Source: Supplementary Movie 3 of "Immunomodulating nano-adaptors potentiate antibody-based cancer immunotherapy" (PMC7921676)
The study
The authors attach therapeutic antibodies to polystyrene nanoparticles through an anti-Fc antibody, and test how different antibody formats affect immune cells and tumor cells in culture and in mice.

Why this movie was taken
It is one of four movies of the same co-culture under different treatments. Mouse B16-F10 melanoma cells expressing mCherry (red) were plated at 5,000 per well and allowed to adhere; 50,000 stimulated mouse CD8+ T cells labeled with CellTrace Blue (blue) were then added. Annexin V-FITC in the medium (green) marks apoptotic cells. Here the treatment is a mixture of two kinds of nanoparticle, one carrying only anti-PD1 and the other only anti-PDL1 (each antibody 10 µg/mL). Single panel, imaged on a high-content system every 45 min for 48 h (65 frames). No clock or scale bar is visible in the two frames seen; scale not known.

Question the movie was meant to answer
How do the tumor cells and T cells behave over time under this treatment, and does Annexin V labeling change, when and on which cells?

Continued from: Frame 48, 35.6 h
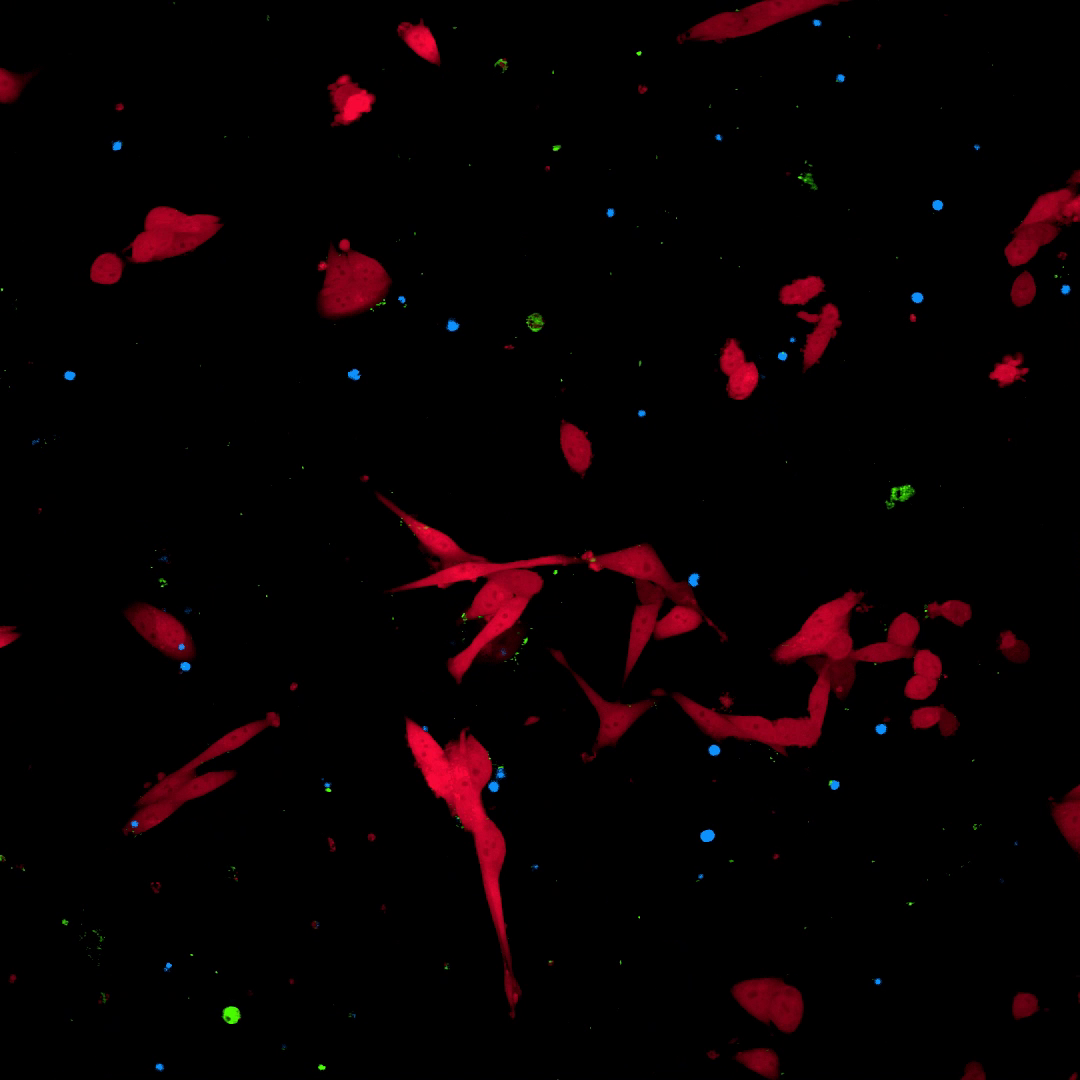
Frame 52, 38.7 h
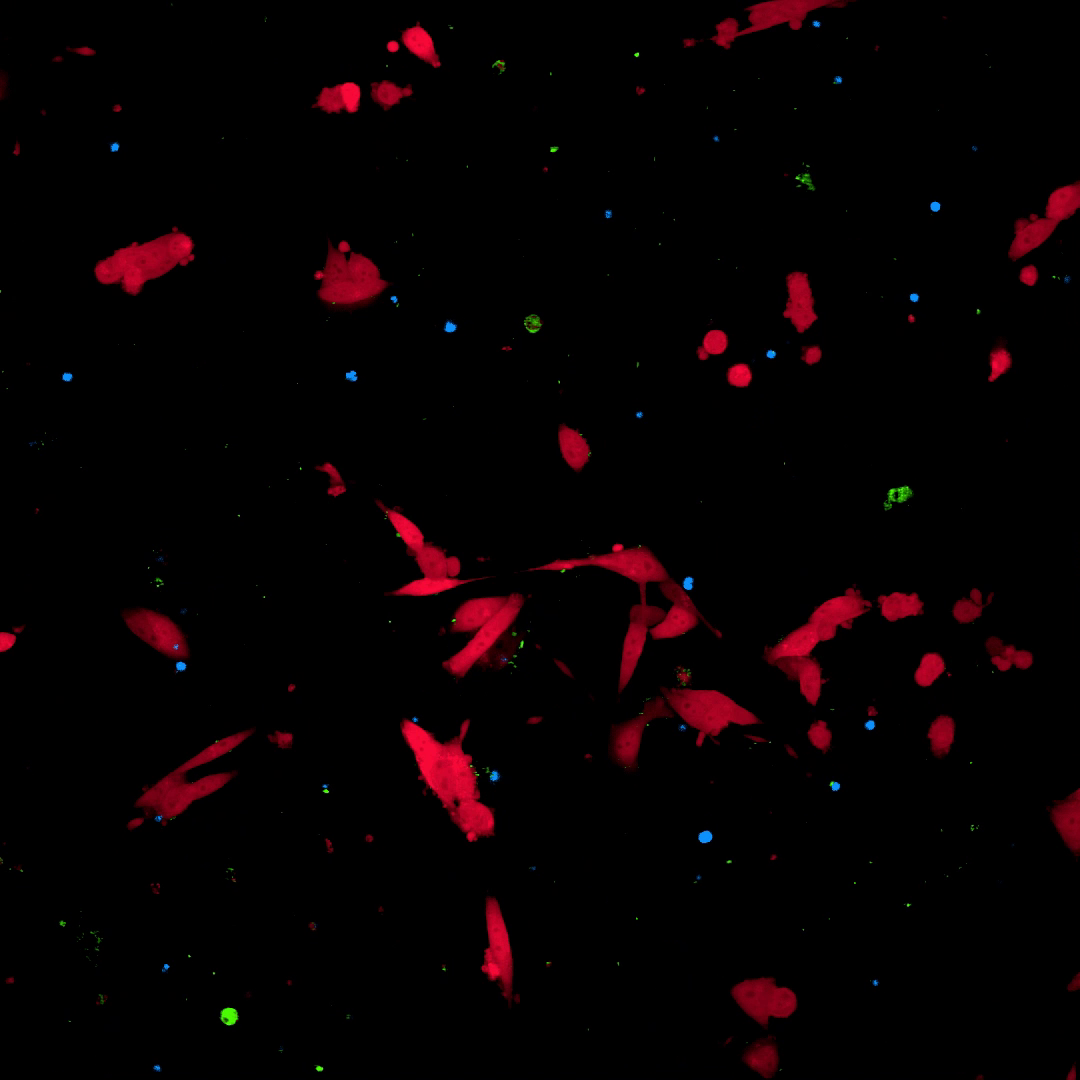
The melanoma cells are losing contacts and more look injured, although death is still patchy. The island's strip breaks into separate cells by 37.2 h, and the long lower-central chain pulls apart at the same time, probably by contraction or weakened adhesion. At the island's far end, one cell becomes lobed and is a cluster of rounded bodies by 38.7 h, consistent with blebbing. Near the upper-right group, two lobes separate into smooth balls, which could be division or detachment. The star-shaped cell smooths into a teardrop, so its raggedness was at least partly reversible.

Annexin V dots the mCherry remnant above the strip from 37.2 h and covers it clearly by 37.9 h. It lies where the knobbly cell lost its mCherry, so that cell most likely ruptured and died, with Annexin V binding its remains afterwards. The spread cells and other blebbing cells gain no extensive label, so apoptosis remains unproven in them.

T cells also decline: the large one below the strip shrinks stepwise to faint remnants without clear Annexin V, and the survivor of the long-lived pair turns granular from 37.2 h. The tumor mass it touches, which includes its former partners, bulges and blebs by 38.7 h. The younger pair still accompanies an intact tumor outline, though one member dims.

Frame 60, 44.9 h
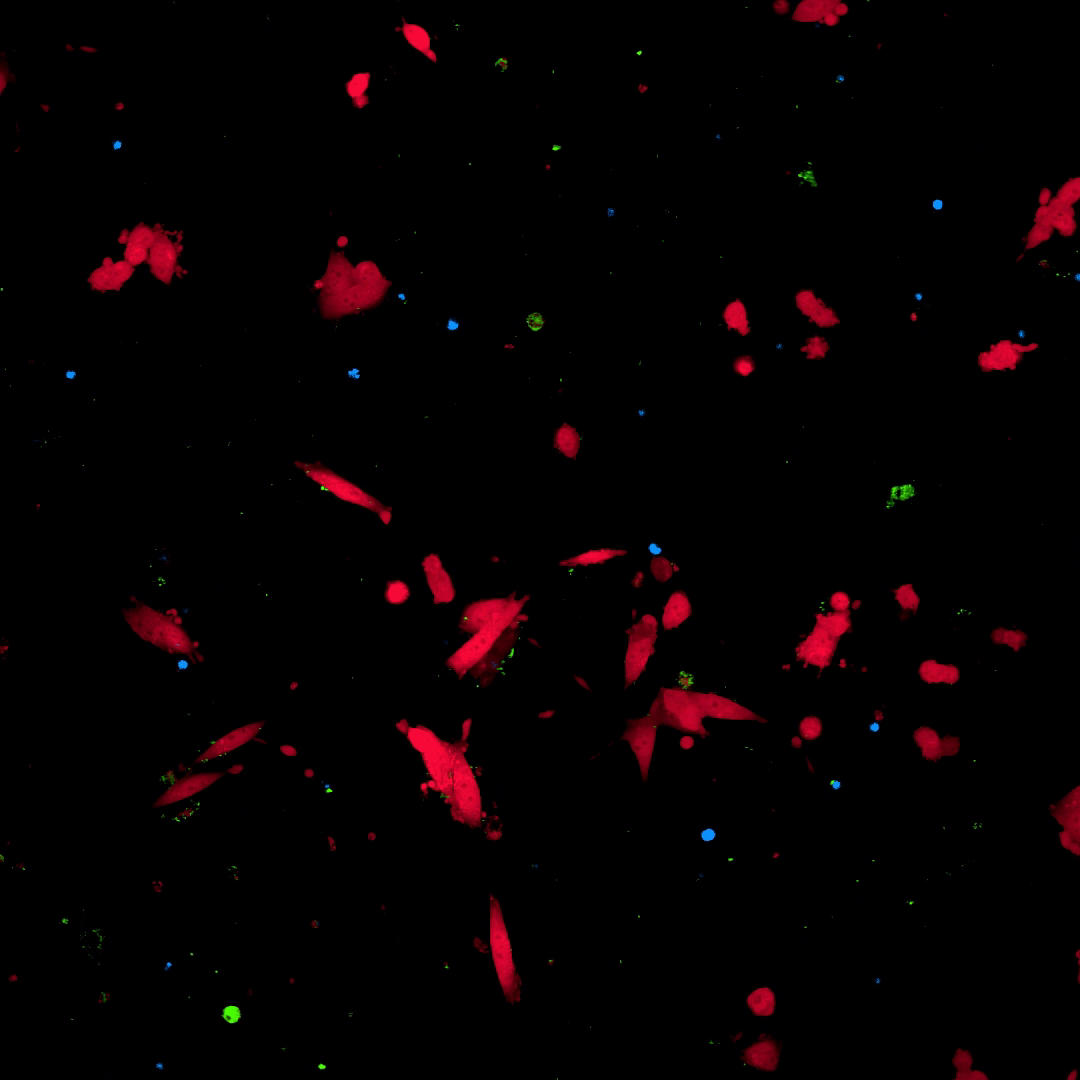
The melanoma cells now die outright in several places. In the left spindle group, one cell blebs at 39.5 h and becomes a sphere by 40.3 h; its neighbour, which carried a T cell, gains an Annexin V-dotted edge from 42.6 h. Both lose their mCherry between 44.1 and 44.9 h, leaving Annexin V-dotted remnants, while two spindles beside them persist. Losing a cytoplasmic protein within one frame means membrane rupture; the labeled edge beforehand suggests that the neighbour exposed phosphatidylserine first. A T cell had been attached to this cell or its parent from the start and broke into specks by 39.5 h, so contact preceded death, without proving that it killed.

Two more rounded bodies rupture: one in the upper-right edge group by 40.3 h, with Annexin V dots from 42.6 h, and a ball at the end of the lower-central mass by 42.6 h, where the long-lived pair's last member has just disintegrated.

The arched central cell, with a T cell at its shoulder, turns knobbly by 39.5 h and leaves small, dim bodies. The upper-left sheet splits into ragged clusters with no T cell in clear contact, so direct contact cannot explain all injury. One central cell stays round for over five hours, too long for an ordinary mitosis. Most blebbing cells remain unlabeled.

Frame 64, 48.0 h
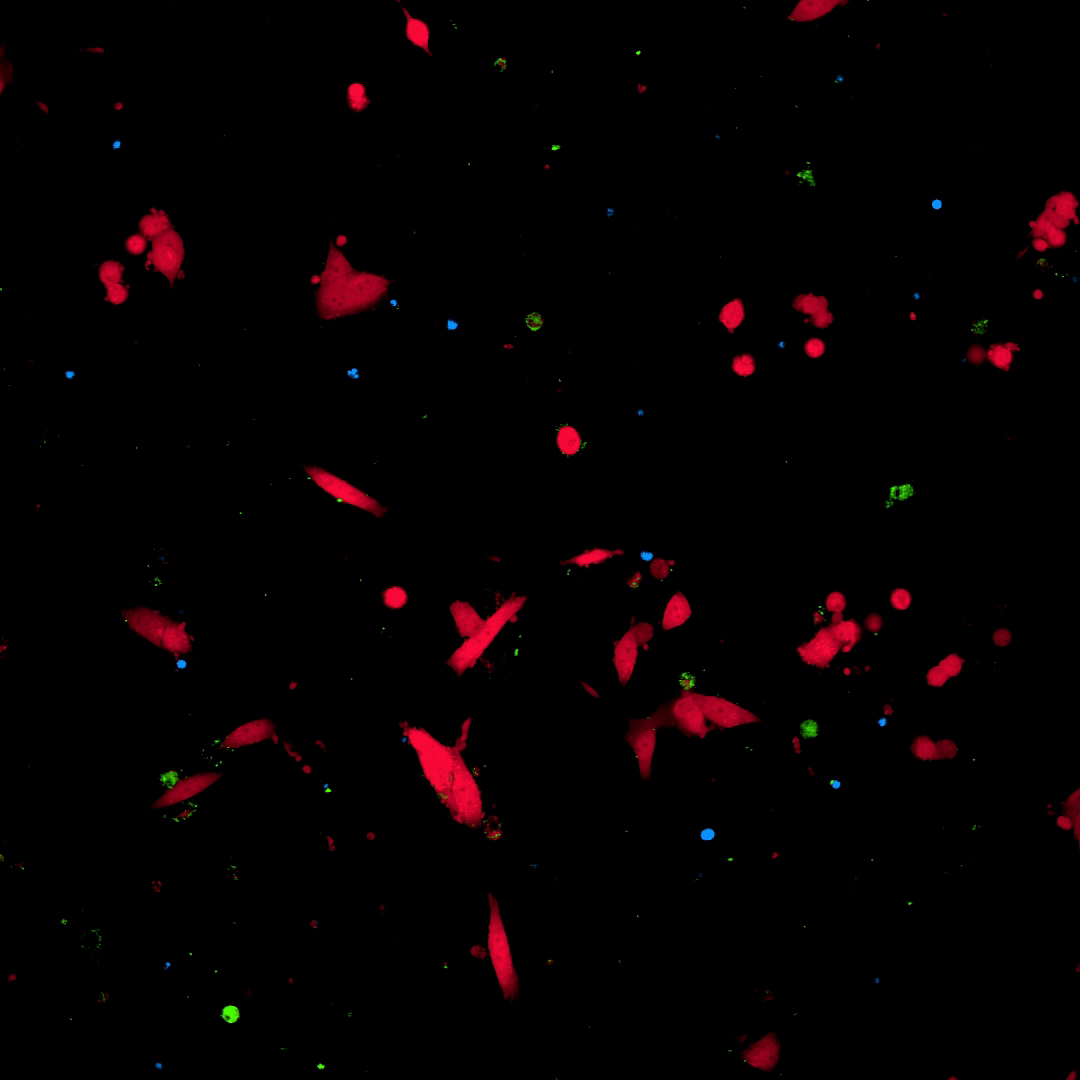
The melanoma cells continue to be lost, and one isolated cell shows the order of events most plainly. A small rounded tumor cell right of the lower-central group keeps its mCherry at 45.7 h, has lost it by 46.5 h, and an Annexin V-positive body lies in its place by 47.2 h, stronger at 48.0 h. Losing mCherry before labeling suggests membrane rupture, with Annexin V reaching inner-leaflet lipid of the remains. A T cell sits nearby but not in clear contact, so the killer is unknown. The remains of the left spindle group follow the same order: the ruptured sphere, only dotted at 44.9 h, is strongly Annexin V-positive from 45.7 h.

Beside the fragmenting cell near the upper-right group, an Annexin V patch is present again at 47.2 h in about the place where one showed at 43.4 h, so it is a flickering remnant and not clearly a new death. One rounded cell near the bottom leaves only faint mCherry scraps by 45.7 h, probably after rupture, while another slides out of view. An isolated central cell rounds up with Annexin V specks along its edge, perhaps early death or adhering debris.

Many spindle-shaped tumor cells survive, including one still touching a T cell. Killing therefore ends late and patchy, and neither T-cell attack nor a particle effect is proven.

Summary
Activated CD8+ T cells kill by recognising a target, forming a synapse and releasing cytotoxic granules; PD-L1 binding PD-1 restrains this. Here separate particles can block each side, but no particle carries both antibodies to bridge the cells. For about 28 h the melanoma cells spread, migrated and divided (likely divisions at 10.1, 12.4, 16.3 and 21.7 h), and their mCherry area rose 2.2-fold. T cells touched them without visible killing: one pair rode its tumor partners for 24 h before one T cell broke down (24.8–27.1 h), and a tumor cell carrying another T cell completed mitosis. CellTrace area fell steadily, to half by about 14 h and by 91% at 48 h, mostly without Annexin V. From 29 h tumor cells contracted, blebbed and separated, and their area returned to its starting value by 48 h. Several ruptured, losing mCherry within one frame: by 35.6, 40.3, 42.6, 44.9 (two cells) and 46.5 h. Many spindle-shaped cells survived.

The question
The movie answers the question largely. Tumor cells grow until about 28 h and then shrink back and die patchily. Annexin V covers few bodies at first, rises by about 6 h and then changes little in total; it marks mainly debris, and later the remains of ruptured tumor cells (from 37.2, 42.6, 44.9 and 47.2 h), usually after mCherry is lost. One left-group cell had a labeled edge before it ruptured. Most blebbing cells never label extensively. The companion movies, one field each, help with cause: tumor area is still rising at 48 h with IgG (4.0-fold) and free antibodies (3.5-fold), without comparable blebbing, so late tumor loss here is unlikely to be plain culture stress. T-cell CellTrace falls about as much there (88% and 91%), so its decline is not specific to this treatment and may include bleaching or dye dilution. Whether T cells or the particles themselves injure the tumor is unresolved: some deaths follow long T-cell contact, others show none, and these controls contain no particles.

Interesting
First, long T-cell contact without prompt killing. Adhesion is fairly certain; failed recognition or poor granule release is a guess. In other work most single contacts with antigen-matched B16 cells were survived, and damage from several hits added up (PMC8410835). Calcium imaging, a degranulation reporter and antigen-matched T cells with peptide-pulsed targets would test it.

Second, tumor cells bleb for hours and then rupture, with Annexin V mostly following. This could be late phosphatidylserine exposure or a lytic death route. The order is clear, its cause is not. A caspase-3/7 reporter, a membrane-impermeant DNA dye, and wells with antibody-free particles or without T cells would separate these.

Third, mCherry per tumor pixel rises about 58% by 48 h, against 34% with IgG and 27% with free antibodies. Rounding makes cells thicker, and reporter accumulation may add; the brightest cells reach the display limit, so the size of the change is uncertain. Raw integrated intensity and cell-volume measurements would help.

